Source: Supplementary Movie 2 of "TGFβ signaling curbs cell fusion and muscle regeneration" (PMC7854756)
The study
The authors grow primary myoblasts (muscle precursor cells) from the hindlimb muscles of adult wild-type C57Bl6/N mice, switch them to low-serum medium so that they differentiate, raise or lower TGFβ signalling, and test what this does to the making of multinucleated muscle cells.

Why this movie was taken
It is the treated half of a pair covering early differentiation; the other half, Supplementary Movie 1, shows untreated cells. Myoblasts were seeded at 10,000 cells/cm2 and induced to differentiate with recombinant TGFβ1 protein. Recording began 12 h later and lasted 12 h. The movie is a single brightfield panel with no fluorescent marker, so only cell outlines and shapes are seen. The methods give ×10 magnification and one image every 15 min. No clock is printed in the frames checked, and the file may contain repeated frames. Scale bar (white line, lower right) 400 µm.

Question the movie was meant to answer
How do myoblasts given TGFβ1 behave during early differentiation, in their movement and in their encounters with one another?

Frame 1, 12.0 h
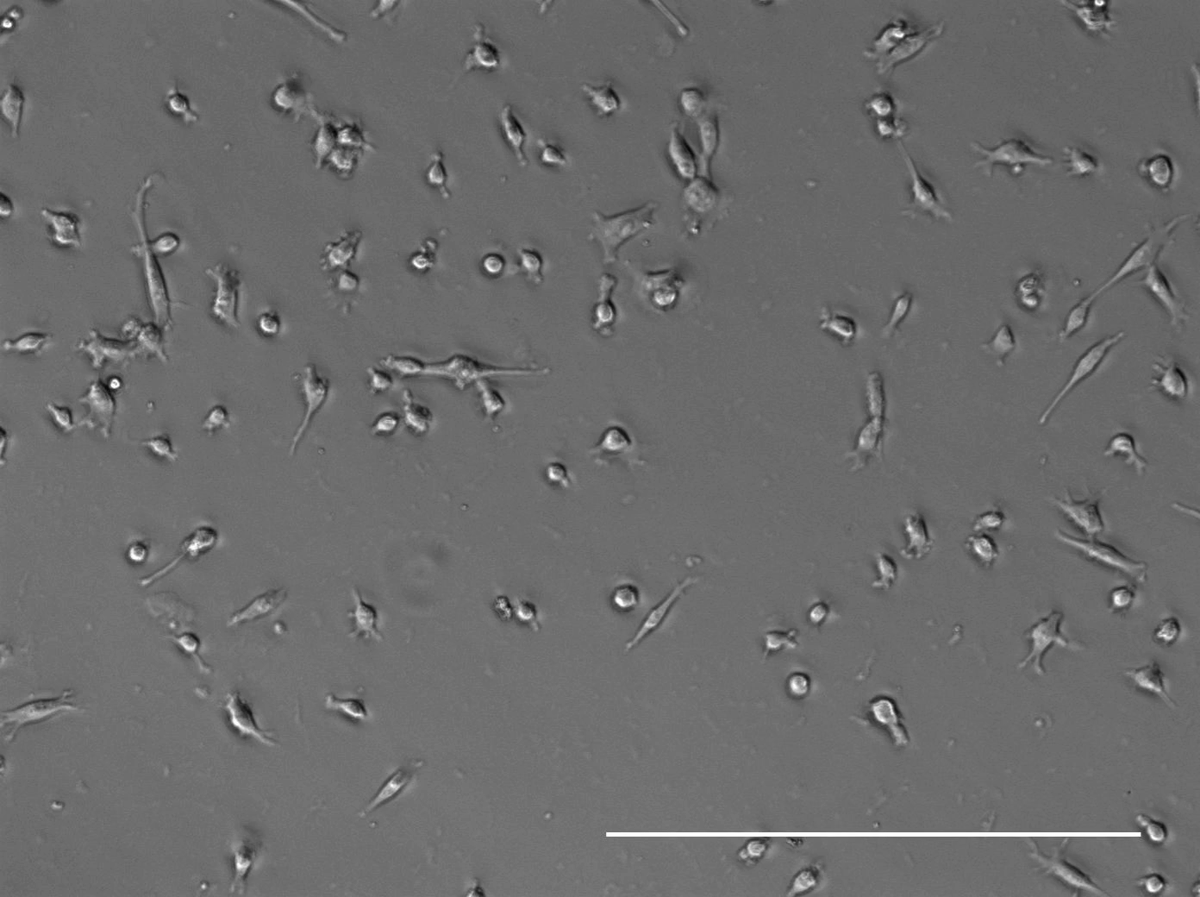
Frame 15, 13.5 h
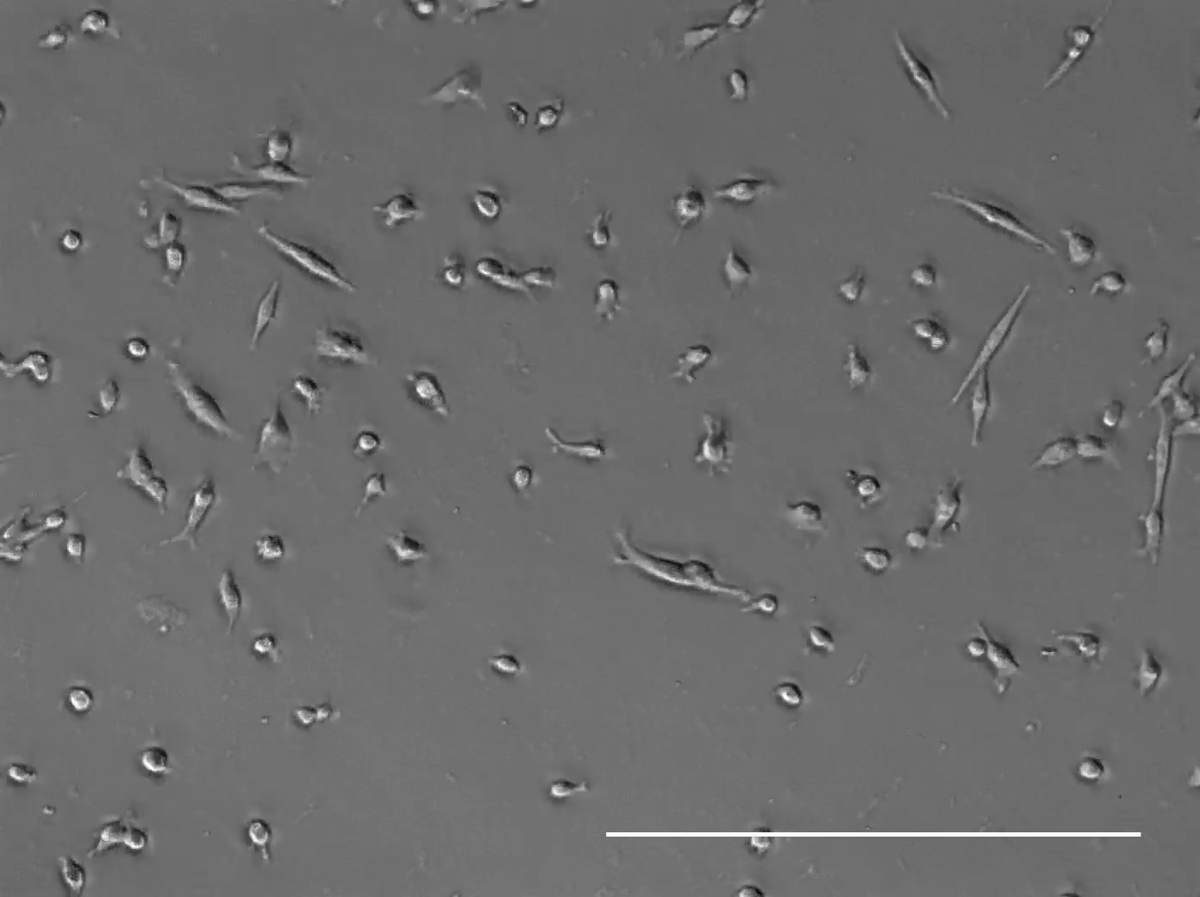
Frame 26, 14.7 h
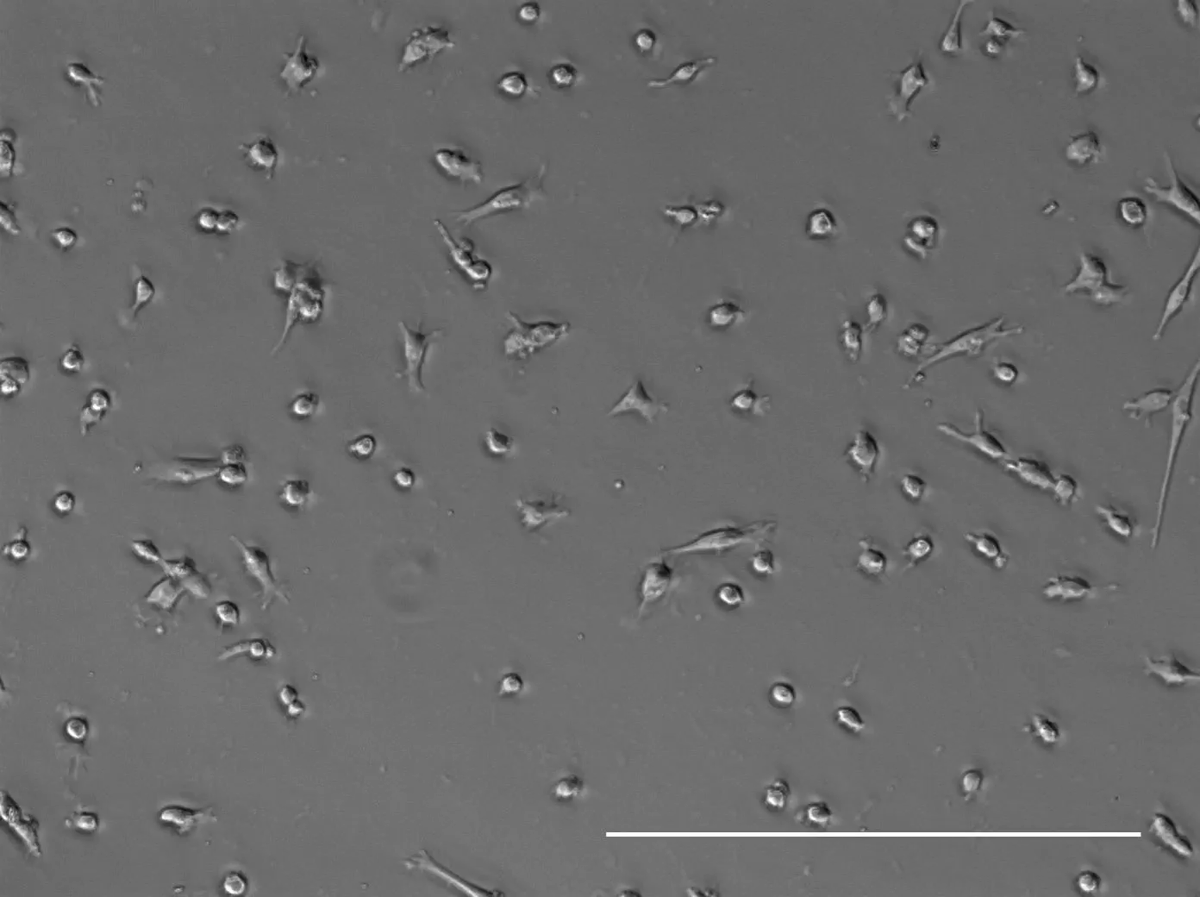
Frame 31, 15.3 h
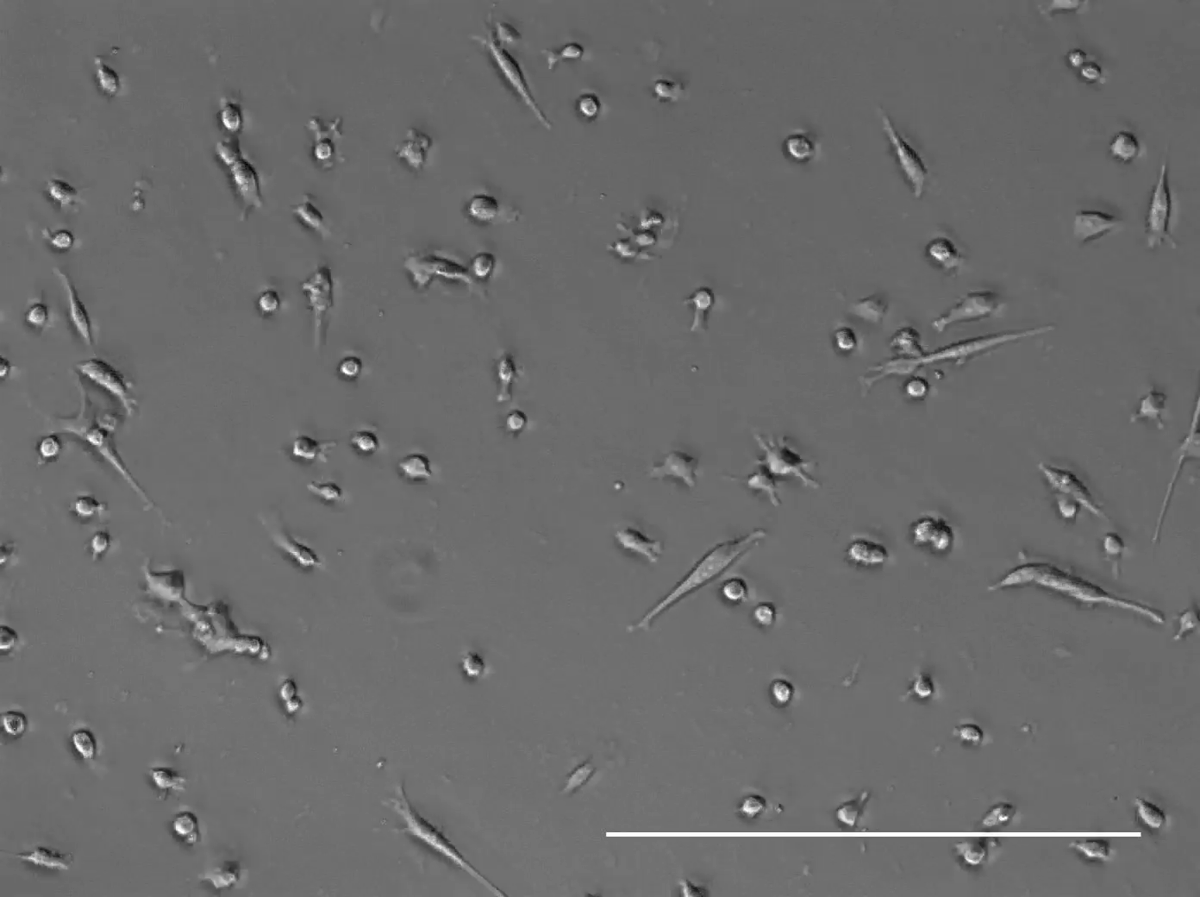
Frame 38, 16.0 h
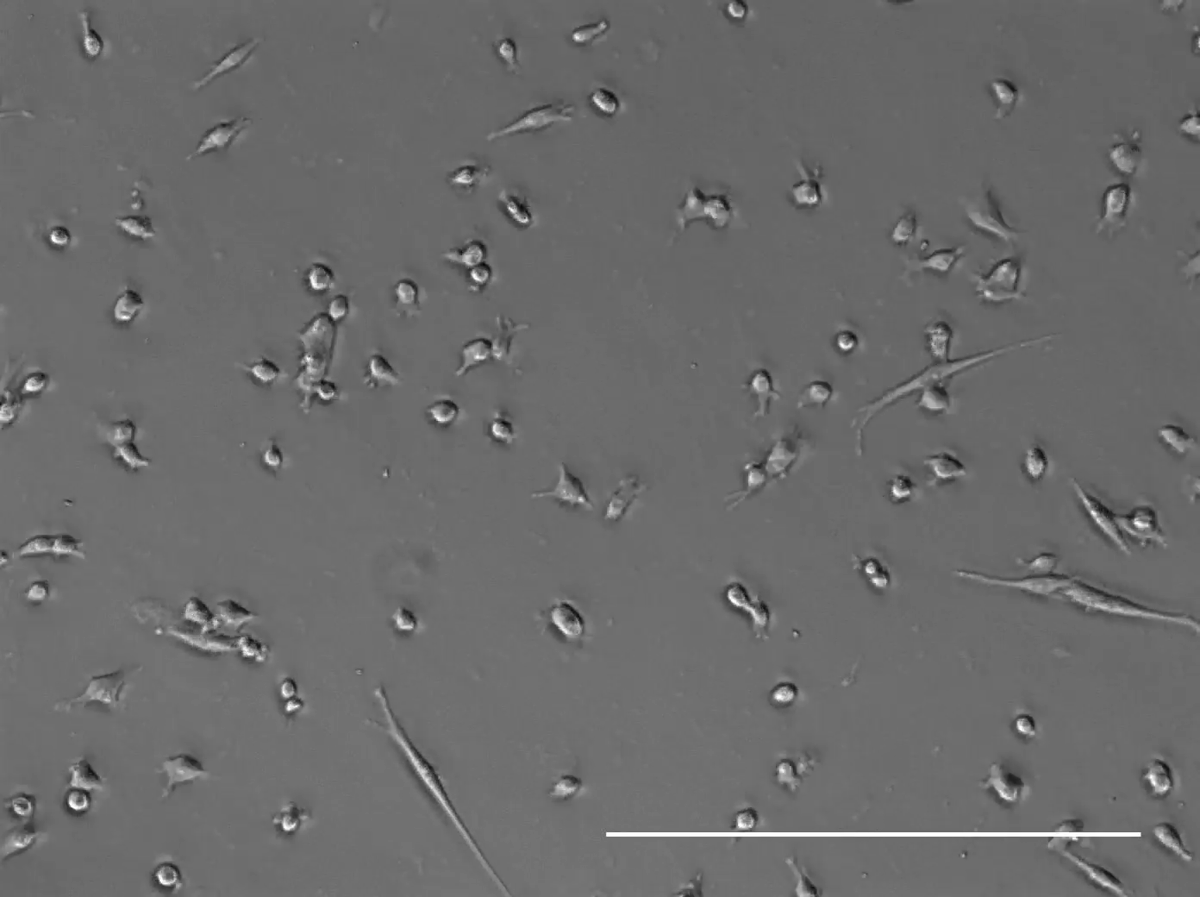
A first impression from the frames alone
A fixed patch on the substrate becomes a meeting site where cells gather repeatedly for hours. Seen: a faint, irregular patch lies on the substrate at 12.0-14.0 h, mostly uncovered. From about 15 h a ruffled cell, a cluster or the end of a chain sits on or against the same spot in nearly every sampled close-up to 24.0 h. Examples are the linked pair at 15.1-15.7 h, the end of the lower-left chain at 16.8-16.9 h, irregular ruffled cells at 17.1-20.8 h and the contracted ring at 23.2 h, with a ragged skirt visible again at 22.4-24.0 h. The notes treated these as separate, unrelated clusters. Established: adhesive footprints and matrix can trap migrating cells, TGFβ raises matrix production in many cells, and dying-cell signals can promote myoblast fusion. Inference: the patch could be deposited matrix, a cell remnant or a scratch that holds cells, so encounters there would depend on the place as well as on random meeting. Chance occupancy in a moderately crowded region is the main alternative.

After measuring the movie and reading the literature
Muscle cells meet often beside one mark
At one place in one dish, beside a faint fixed mark, muscle precursor cells touched one another unusually often for hours, but similar marks in an untreated dish showed little of this and it is not known whether the mark or a slow cell parked on its edge was responsible.

The first reader proposed that a ragged mark on the dish becomes a place where TGFβ1-treated myoblasts meet. What cannot be shown comes first: brightfield has no matrix or death marker, cells were not identified individually, and 24-36 h was not filmed, so neither the nature of the mark nor its causal role is testable here.

Seen. The mark is real, fixed and about 40 µm long. Over 65 distinct images cells cover it far more than most of the field (0.32 against a median of 0.075). I first took this for one parked cell: the right edge has an unbroken run of 48 images, and four unmarked positions hold cells for 36 to 65. A direct test then went against that being the whole story. At the patch centre 31 of 65 images show a merged, multi-cell-sized mask, in 10 bouts, at the 98th-99th percentile of random positions. Stricter thresholds give 21 and 16 of 65, still at or above the 98th percentile, including against nearby positions. The four other long-stay positions had 25, 8, 9 and 0. So this was a meeting place in Movie 2, as the reader saw.

Does the mark cause it? The evidence is mixed. In the first 22 images, when it lay barest, cover was at chance (0.084, 57th percentile) and 2 images were merged, though its right edge was already busy. Movie 4 shows the same field later. There cells cover the mark no more than an average place (0.111, 68th percentile), yet merged images remain high at the centre (10 to 33 of 97 by threshold, 90th-94th percentile) and higher at the right edge (26 to 47 of 97, 97th-98th). That is persistence at one place, not an independent repeat. In untreated Movie 1, 0 of 3 similar marks reached the 90th percentile at the standard threshold (9, 1 and 8 of 65); Movie 3 values, 89th-95th, are confused by elongated cells and debris.

The likeliest account is a slow, ruffled cell in a crowded area that passing cells touch (about 60%), with the mark incidental. A hold exerted by the mark is about 25%, and chance crowding chosen after viewing about 15%. These are judgements, not computed.

The paper reports mean speed and contact frequency, not where contacts occur. The nearest opened work, footprint memory in MDCK cells (PMC8257581), makes a mark effect plausible. The claim kept is narrow: one site, in one field, with frequent contacts and an unknown cause.

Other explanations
1. The mark (matrix, remnant or footprint) holds cells, directly or by holding one cell that others meet. For: highest-ranked contact excess in Movie 2, persistence in Movie 4, strongest at the right edge. Against: chance cover early and in Movie 4; 0 of 3 Movie 1 marks. About 25%.
2. Local crowding or chosen-after-seeing chance, with no special resident. For: one site picked from the whole field; a spot with an equal cover peak within 25 px occurs in 0.6% of positions, 1.75% at 0.9x; the early ring is already at the 85th percentile. Against: 98th percentile or above versus positions 60-220 px away. About 15%.
3. Faint patch texture counted as a cell or bridging cells. Partly real at the low threshold, but the bare patch mostly scores empty at the strict ones and the Movie 2 excess remains.
4. TGFβ-dependent matrix. Untested; similar marks exist without TGFβ1 and this one is present from the first frame.

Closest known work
Nearest, opened in passages: PMC8257581. MDCK cells deposit fibronectin and laminin footprints that draw cells back to visited areas. Same idea of place memory; differs in cell type, patterned substrate, staining and many cells. Left as new here: only a single myoblast site with frequent contacts; attraction by the mark is not shown.
PMC12528690, opened in passages: dying cells leave a membrane footprint that flags the site to phagocytes. Possibly similar remnant; no death was seen here, and the mark lasts from 12 h to 36-60 h.
Abstracts only: PMC10431708 (fibroblast tracks steer cancer cells); PMC12897927 (phagocytic myoblasts and apoptotic cells); PMC13594122 (matrix stress biases myoblast fusion).

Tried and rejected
My first verdict, that the site shows long stay without unusual gathering, was rejected by checks. It had rested on counting onsets of occupancy (3 at the right edge, 7 at the centre), which cannot see visitors to an already occupied spot. Phase correlation for drift in Movie 2 failed. Patch texture over time, tried as a test for erosion, was confounded by drift. Template tracking of the patch fails once it is covered; in Movie 4 the ring template matched weakly (often below 0.5). Individual cells and visits were not tracked, and no matrix or death marker exists.

